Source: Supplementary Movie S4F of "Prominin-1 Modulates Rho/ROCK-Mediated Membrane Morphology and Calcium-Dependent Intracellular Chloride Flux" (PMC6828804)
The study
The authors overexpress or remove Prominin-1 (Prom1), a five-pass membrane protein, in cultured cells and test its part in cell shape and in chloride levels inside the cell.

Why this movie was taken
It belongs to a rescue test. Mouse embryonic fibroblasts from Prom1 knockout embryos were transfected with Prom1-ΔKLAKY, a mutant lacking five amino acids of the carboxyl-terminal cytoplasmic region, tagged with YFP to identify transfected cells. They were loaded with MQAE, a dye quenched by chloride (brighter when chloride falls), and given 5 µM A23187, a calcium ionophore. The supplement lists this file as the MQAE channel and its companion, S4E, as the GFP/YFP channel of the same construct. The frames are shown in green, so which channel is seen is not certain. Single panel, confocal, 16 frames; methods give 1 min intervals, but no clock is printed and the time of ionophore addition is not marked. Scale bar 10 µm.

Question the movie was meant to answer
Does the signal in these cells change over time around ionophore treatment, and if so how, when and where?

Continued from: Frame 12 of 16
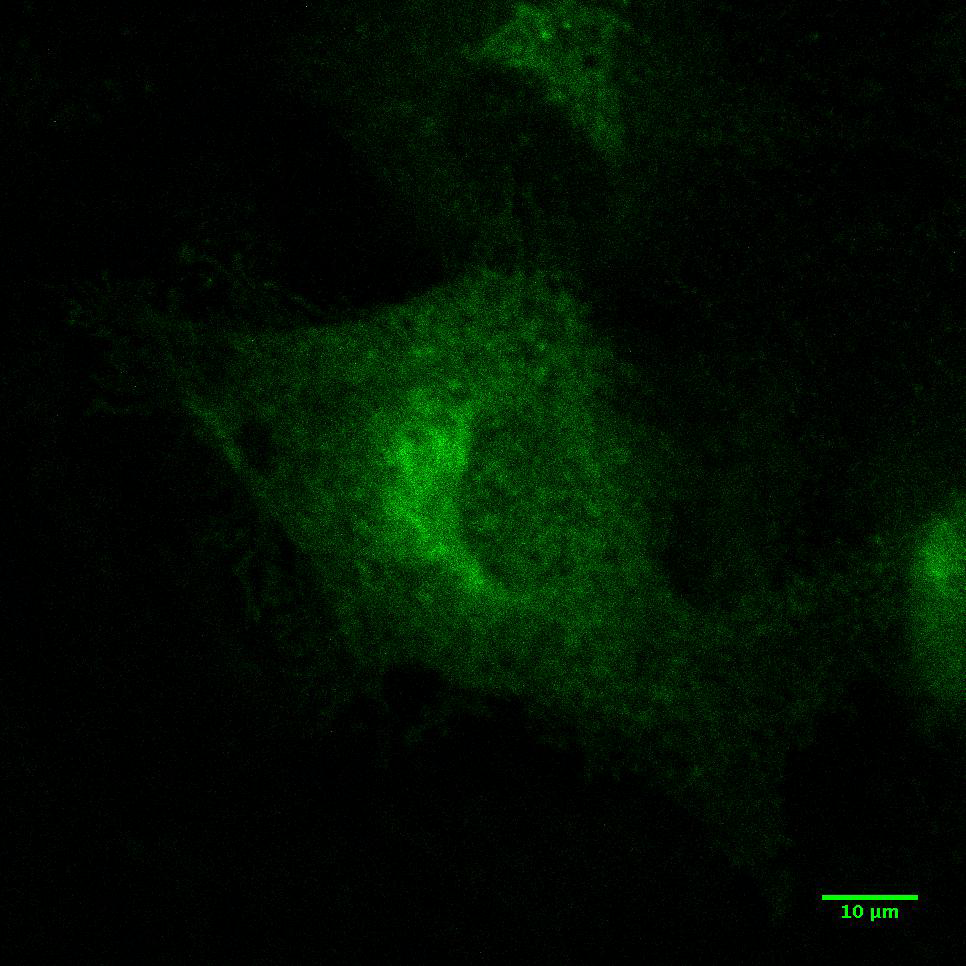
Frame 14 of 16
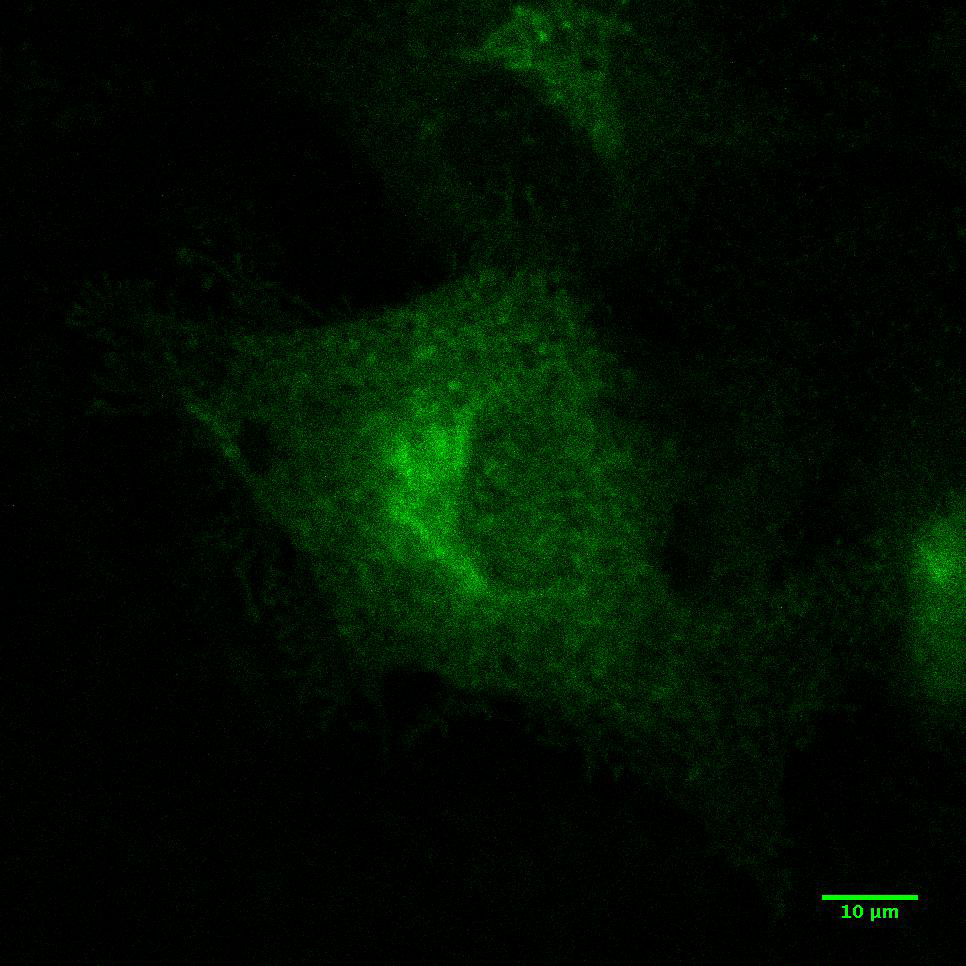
The fibroblast's fading has stopped, and its nuclear envelope and Golgi are still intact. The presumed Golgi crescent stays at the same level, and its edge against the nucleus sharpens. A thin line of nuclear envelope reappears, first at the crescent's lower end and then also curving from its upper end. The nuclear interior, cytoplasm and thin margin all hold their levels too, so neither bleaching nor loss of the tagged protein is progressing.

The downward drift described earlier has paused, perhaps with a slight rise beside the crescent. A real return to mid-nucleus has not happened, because the far nuclear border stays indistinct and the strands beneath the flat neighbour, which lie near the substrate, are if anything clearer.

The remaining fine marginal processes stay clear and extended, the gap where one withdrew stays open apart from a short stub, and the flat neighbour barely changes. This argues against continuing retraction or a contraction of the whole cell. Whatever chloride is doing now cannot be read from YFP.

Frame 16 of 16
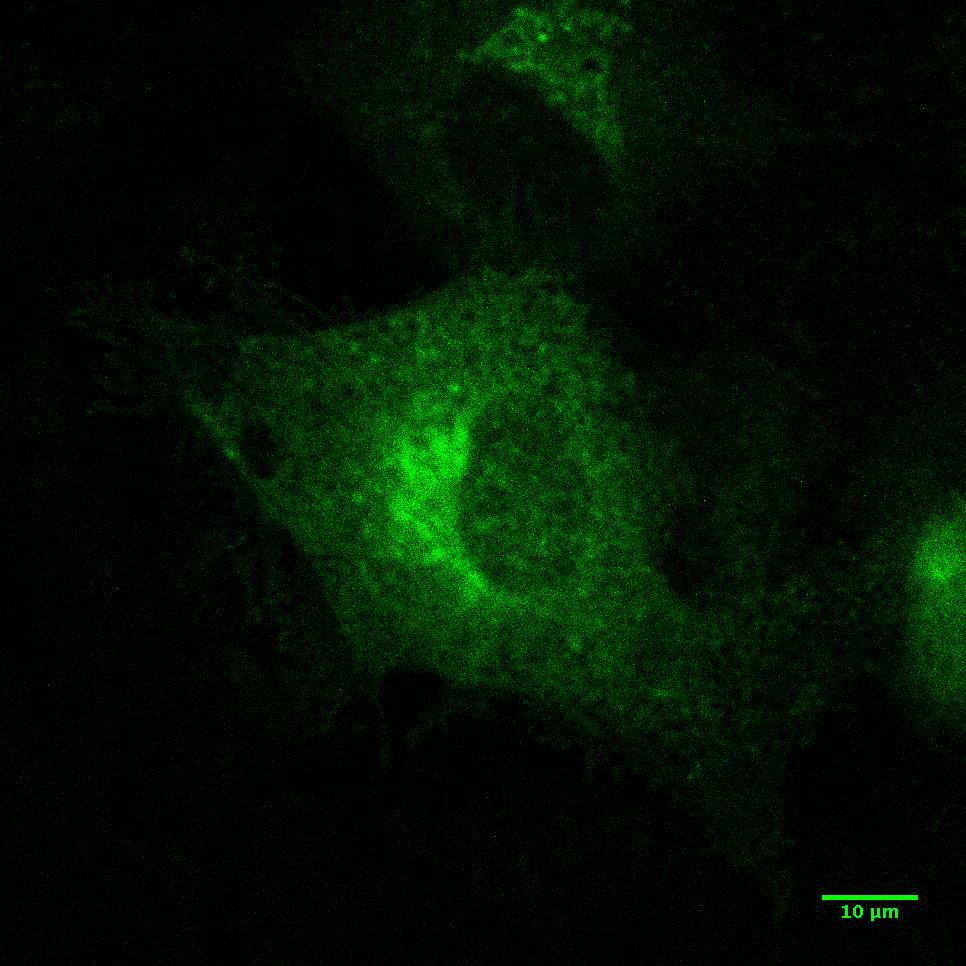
The fibroblast ends with its secretory pathway intact, and its late brightening comes mostly from the section rising toward mid-nucleus. Over two minutes the presumed Golgi crescent gains about 27% where it sits, the nuclear border beside it sharpens and puncta stand out in the cytoplasm, while the nuclear region gains about 12% and the fine, branched processes lose contrast. The flat neighbour regains a clearer nuclear outline and the compact cell looks slightly larger and brighter, as a shared focal rise would produce. The crescent returns to within about 6% of its first level, so bleaching and protein loss over the whole movie were small.

The cell body ends with the same outline, still spread and with its fringe attached. One change is lasting: the long process that first reached into the gap beside the flat neighbour has not grown back, leaving only a short stub.

As a record of YFP, this movie shows that Prom1-ΔKLAKY stays in the presumed Golgi, ER and fine processes throughout. It cannot show whether the mutant rescues chloride efflux; only the dye recording can address that.

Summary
Prom1 normally passes through the ER and Golgi to the plasma membrane and its protrusions. The signal here is almost certainly YFP on Prom1-ΔKLAKY: only a few cells shine, whereas the companion recording (listed as S4E) shows dye in every cell of the same field. It therefore maps the protein, not chloride. Times assume 1 min intervals.

From 0 to 15 min the fibroblast's body stayed spread, with a compact, presumed Golgi crescent against its nucleus, an ER-like mesh and branched marginal processes. At 1 min these blurred while a taller neighbour sharpened, and by 2 min they had returned. The signal fell at 3 min, recovered with a crisp nuclear envelope at 4 min and held to about 8 min. It then dimmed until 11 min, stabilised to 13 min and partly recovered by 15 min, with the crescent about 6% below its start. Focus explains most of this, and bleaching was small. One thin process retracted from about 10 µm at 2 min to a stub under 2 µm by 6 min and did not regrow; there was no rounding, blebbing or Golgi scattering.

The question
The signal changes, but it is YFP and follows focus: the largest swings are early (frames 1 to 5), then a plateau, a decline (9 to 12) and a modest recovery (14 to 16), strongest at the crescent. The ionophore was probably added around frames 2 to 3, because the GFP-control and full-length recordings are disturbed there too, but this is not marked.

In the companion dye recording MQAE dips at frames 2 and 3 and then brightens. Over the fibroblast's nucleus it doubles from frame 1 to 16, but it rises just as much, 2.0- to 2.2-fold, over nuclei of neighbours with no visible YFP. That is compatible with chloride loss in all these cells, but shows no extra effect of the mutant. The single GFP-control and full-length cells also brighten, the latter beyond the display range, so rescue by Prom1-ΔKLAKY cannot be judged from these movies.

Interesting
First, a process in the gap beside the flat neighbour withdraws at about 2 µm per minute (frames 3 to 8), soon after the probable ionophore addition, while a process beside it stays. I am confident of the retraction, because it does not return when basal structures sharpen, but not of its cause: calcium-driven actin change or ordinary turnover. Vehicle-only movies with calcium and actin reporters would separate these.

Second, the mutant concentrates beside the nucleus throughout. The tail deletion may slow export from the Golgi, though overexpression or normal traffic could look the same. I am fairly confident of the location, not of the cause. Golgi co-staining and surface labelling against full-length Prom1-YFP at matched expression would test it.

Third, the dark areas in the fibroblast are not all its own. The dark bay at its far side matches the nucleus of another dye-filled cell, so its thin sheet probably runs over or under that cell; less likely, the cell has two nuclei. The small dark space near its edge overlaps a dye-bright body, perhaps another cell's protrusion or a large vesicle. In the flat neighbour, a small space is dark in both recordings, as a vacuole or macropinosome would be. Confidence is moderate for the covered nucleus and low for the rest; z-stacks in both channels and dextran uptake would help.

